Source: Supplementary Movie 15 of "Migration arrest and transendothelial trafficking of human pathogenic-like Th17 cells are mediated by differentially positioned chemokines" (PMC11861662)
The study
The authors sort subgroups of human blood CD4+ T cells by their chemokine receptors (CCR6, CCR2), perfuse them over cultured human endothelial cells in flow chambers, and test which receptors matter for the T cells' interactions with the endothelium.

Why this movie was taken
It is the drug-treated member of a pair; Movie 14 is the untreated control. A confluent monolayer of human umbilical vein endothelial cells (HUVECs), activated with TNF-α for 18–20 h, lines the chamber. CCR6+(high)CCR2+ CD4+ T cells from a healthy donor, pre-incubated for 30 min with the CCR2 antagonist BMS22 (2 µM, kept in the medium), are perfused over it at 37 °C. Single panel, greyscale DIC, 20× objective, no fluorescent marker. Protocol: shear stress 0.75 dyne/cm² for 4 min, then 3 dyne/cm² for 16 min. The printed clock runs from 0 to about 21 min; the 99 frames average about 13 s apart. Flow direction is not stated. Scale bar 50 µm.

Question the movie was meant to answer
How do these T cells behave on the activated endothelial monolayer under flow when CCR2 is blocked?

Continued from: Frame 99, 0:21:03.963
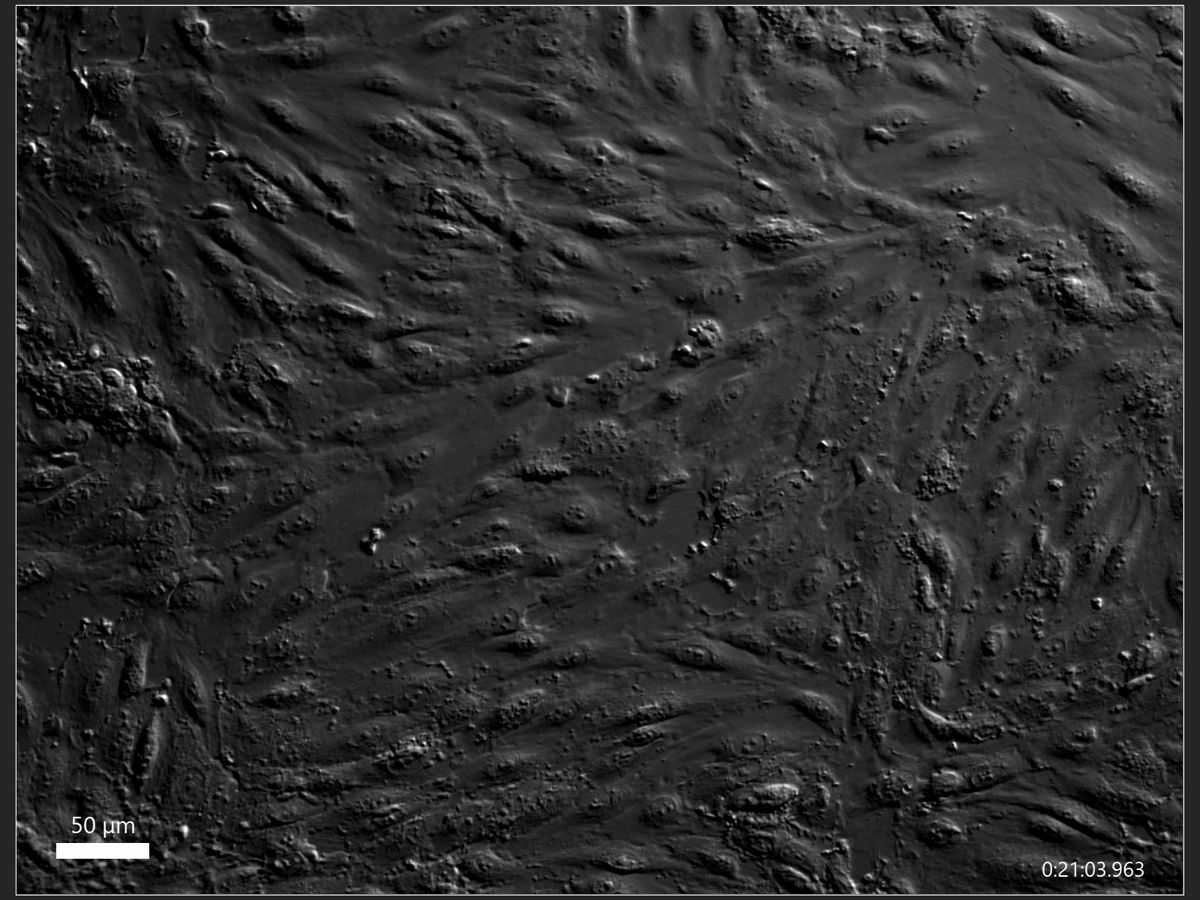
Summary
TNF-α-activated HUVECs act as inflamed vessel wall, probably catching T cells with E-selectin and VCAM-1. Under low shear, round T cells arrived from about 17 s; some arrested while others soon left. By 3:38 roughly twenty bright cells sat on the sheet, several elongating, probably by actin-driven protrusion on integrin contacts. Shear should have risen to 3 dyne/cm² at about 4 min, when several loosely held cells disappeared. Firmly attached cells then crawled at about 4-10 µm/min in differing directions, which argues against passive drift.

From about 6 min to 15:20, about ten T cells one after another lost their bright relief while a low, lobed outline appeared at the same place. Several of these outlines then moved on as flat bodies, so the cells were alive and probably beneath the endothelium. At least one cell, at the left edge, more likely detached (13:42), and some others left no traceable outline. Only one bright crawler remained by 18:40; it extended, contracted and turned through 21:03. Meanwhile the endothelium blebbed and opened gaps, some of which were partly re-covered.

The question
With CCR2 blocked, these T cells still arrest, spread, polarize and crawl under flow, and many probably transmigrate. Arrest and spreading show at 1:24-3:38, crawling at 6:11-10:06, and probable entry from about 6:11 to 15:20; the clearest examples are the right-of-centre cell at 6:11-7:02 and the upper-left cell at 10:33-11:30, followed to the end.

DIC cannot prove depth here, but in a related assay confocal imaging confirmed migration beneath the endothelium (PMC5869018). In the untreated Movie 14, the three cells I followed go through the same sequence at about 7:00-9:10. One field each, with dying endothelial cells that mimic T cells, cannot show whether BMS22 lowered the fraction that crosses or delayed it. CCR6, CCR5 or direct integrin binding might support the remaining steps, but none is tested here.

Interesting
First, so many probable entries are surprising. In human MAIT cells, the same antagonist left rolling and arrest intact but strongly reduced transmigration (PMC5869018). Incomplete blockade, another receptor, or easier passage through a damaged sheet could explain the difference; I am moderately sure of the entries and unsure of the cause. Scoring the fate of every arrested cell in several fields and donors, with labelled junctions and a dose series, would test it.

Second, the endothelium repeatedly opens gaps: on the right from about 3:00, re-covered by a thin lamella from about 7 min; in the centre from about 13:42, beside a sinking T cell; just below that by 15:54; and near the upper-left corner at about 19:30. I am fairly sure these are real openings, because retracting edges and scratch-like marks on the bare surface are visible. Whether T cells cause them is a guess. VE-cadherin imaging with and without T cells would tell.

Third, the formerly S-shaped T cell crawls on the luminal side throughout, turning about 90° near 17:34 without evident entry, although others crossed within minutes. It may lack an exit signal that they received, or may simply be slow. Its behaviour is clear; the cause is a guess. Comparing luminal residence times with the control and on CCL2-depleted endothelium would help.

